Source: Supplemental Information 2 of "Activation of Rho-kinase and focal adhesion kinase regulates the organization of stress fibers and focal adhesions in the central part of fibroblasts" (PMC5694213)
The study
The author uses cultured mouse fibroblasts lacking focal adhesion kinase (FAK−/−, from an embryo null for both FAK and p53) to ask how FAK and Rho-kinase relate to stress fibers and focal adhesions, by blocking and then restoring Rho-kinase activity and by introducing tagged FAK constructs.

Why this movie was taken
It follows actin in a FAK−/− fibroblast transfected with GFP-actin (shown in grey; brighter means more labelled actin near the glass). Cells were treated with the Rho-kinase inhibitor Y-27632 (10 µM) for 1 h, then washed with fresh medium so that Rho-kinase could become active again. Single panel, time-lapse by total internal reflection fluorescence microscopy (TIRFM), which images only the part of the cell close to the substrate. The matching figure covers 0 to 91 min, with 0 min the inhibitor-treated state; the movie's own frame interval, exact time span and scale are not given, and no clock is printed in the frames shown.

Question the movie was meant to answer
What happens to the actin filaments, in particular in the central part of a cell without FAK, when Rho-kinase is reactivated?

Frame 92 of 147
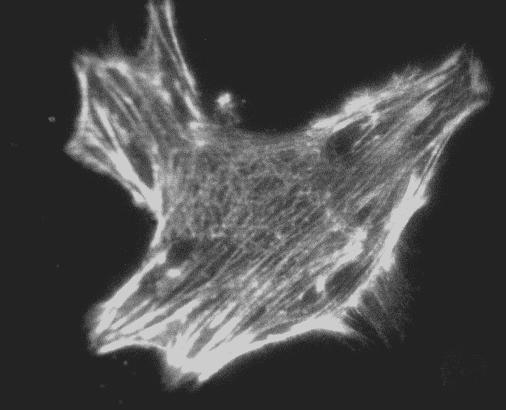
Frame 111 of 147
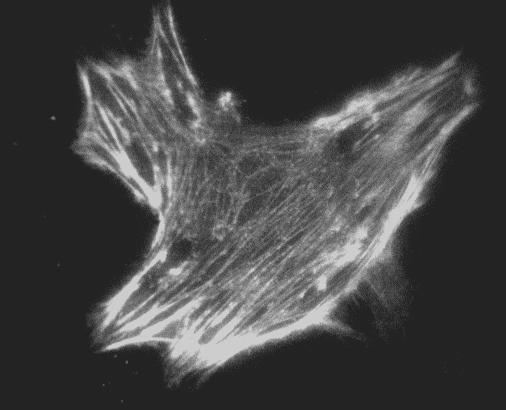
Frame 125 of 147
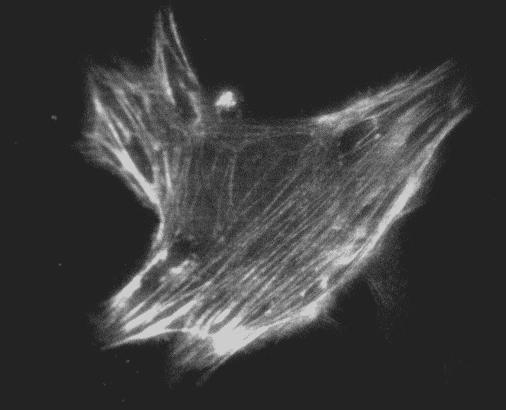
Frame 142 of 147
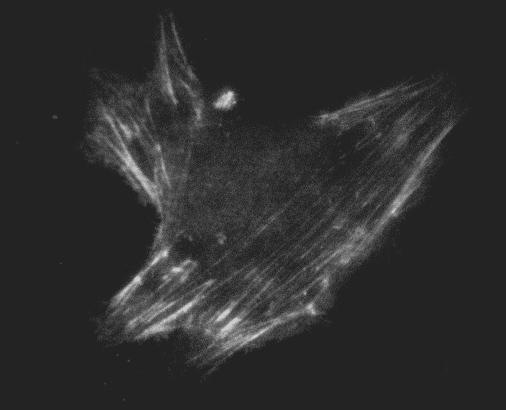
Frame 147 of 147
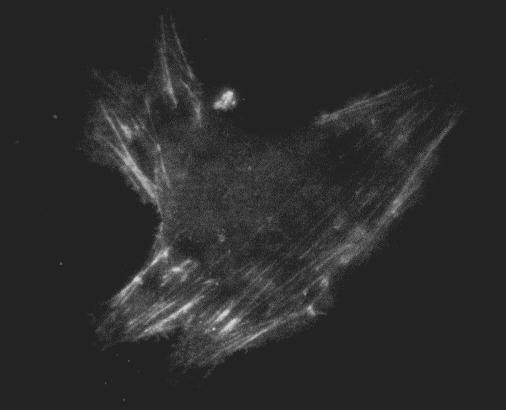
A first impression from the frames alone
Mesh-derived cables slide sideways along the margin cable before they vanish. Seen: the reticular mesh opens into a few steep strands, one with a hooked or looped lower end near an actin knot. They meet the cables of the concave upper margin at angled junctions. By frames 126-134 the last strand has shifted sideways and straightened, and then it fades. Known: a ventral stress fiber held by adhesions at both ends should not translocate sideways. Inference: these cables hang from other actin or from the cortex rather than from substrate adhesions, so they zip and drift until they are lost. That would give a mechanical reason why the FAK-null center gains alignment without lasting fibers: the bundling works but the anchorage fails.

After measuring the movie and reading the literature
Vanishing actin cable swings sideways before it fades
In one fibroblast lacking FAK, as the central actin mesh disappears, the upper part of one thin cable swings about 3 µm sideways along the cell edge at about the time a branch at its upper end is lost, and then the cable fades; why it swings was not tested.

First, what is missing. This is one cell, with one well-tracked strand and one less secure neighbour. No adhesion was labelled, nothing was cut, and there is no actin movie of a FAK-restored cell. So the first reader's sideways movement can be checked, but the claim that anchorage fails for lack of FAK cannot.

The movement is real at the upper end. The high-power movie shows the same cell, its frame n matching main frame n+55, at one frame per minute. As the mesh opens, the clearest strand hangs from the margin bundle by a Y-shaped junction. Between 68 and 76 min its top moves about 21 pixels, some 3 µm, to the right as one continuous ridge; a second tracker and block matching agree. The shift shrinks to about zero near the lower visible end, so the strand swings. The margin beside it moves sideways by only 1 to 4 pixels in the same frames, so the strand end slides relative to the margin. Debris on the glass is still, and the left fibres move the other way.

Some details need correcting. The low-power 'last strand' is two pieces lying side by side, which do not visibly zip. The neighbour leads to an actin knot that is nearly fixed, moving 0 to 3 pixels, and outlasts the strands. The hook belongs to that neighbour.

I think the upper end is tied to other, movable actin (about 70%), and that loss of the left branch let the right branch pull the strand over (about 45%). The left branch drops from clearly above background at 69 min to background by 73 min, while the right branch persists. Against this, the left branch is still marginally detectable when the swing has begun, the neighbour moves right in the same minutes, the strand's lower contact also fades then, and the oblique fibres and knot shift slightly right. A shared movement of the cortex is a serious rival. The final fading may be disassembly or lifting out of the TIRF layer.

The source paper displays these minutes in Fig. 4 but states only that the filaments did not converge and disappeared. The nearest paper, PMC7877910, already describes cortical mesh becoming bundles, ends on existing actomyosin, and attempts that leave no stable fibre. PMC4714978 describes lateral movement and loss of non-contractile bundles. What remains is one measured example in a FAK-null cell.

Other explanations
1. A shared local movement of the cortex between margin and knot carries both strands (about 30%). For: two strands move right together; the oblique fibres and the knot each shift +3 px in the same frames. Against: the margin blocks at either side move only +1 to +4, and the motion is near zero lower on the strand.
2. Lower contact lost first, so the strand swings because its lower end is freed (about 15%). For: the fading of the lower contact falls in the same minutes. Against: the largest motion is at the top.
3. One strand fades and another appears beside it (about 7% for the upper ridge). Against: continuous per-minute ridge and blocks correlating at 0.69-0.86. It is true of the lower half, which belongs to a neighbour.
4. Drift, focus or resampling artefact (under 3%). Against: still debris, and left fibres moving the other way.
5. Separate question, why it fades: lifting out of the TIRF layer is not excluded. Frames 120 to 136: margin strip keeps 31%, oblique fibres 52%, centre 57%, plaque 71%, debris 86%. Upward tilt could also distort the apparent swing.
6. Anchorage fails because FAK is absent: untestable, no FAK-positive actin movie.

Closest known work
PMC7877910 (eLife 2021; opened by keyword), nearest. Same: ventral cortical mesh reorganises into thin bundles in TIRF, including in mouse fibroblasts; a bundle may end on existing actomyosin rather than a focal adhesion; non-productive myosin pulses leave no stable bundle; a tug-of-war selects ends. Differs: not FAK-null; no swing of a strand end along a margin bundle in the passages read.
PMC4714978 (eLife 2015; opened by keyword). Same: connected bundles move and fuse laterally, and non-contractile ones are disassembled. Differs: arcs in U2OS cells.
PMC5694213 (source, opened): same data, not described.
PMC4728200 (title and abstract only): force balance at actin nodes, not opened.
Left as new: one measured example of a strand end sliding along the margin during mesh loss in a FAK-null cell.

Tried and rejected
Automatic margin-height tracking was unstable and dropped; block correlation replaced it. Three control ridge tracks hopped. Rejected: zipping of the last strands (two pieces visible); both ends sliding (motion near zero low on the strand, knot nearly fixed); sideways carriage by the margin bundle as the whole explanation. An order of events between branch loss and swing could not be established. Ten searches found no report of this exact event; coverage is open PMC titles and abstracts only.

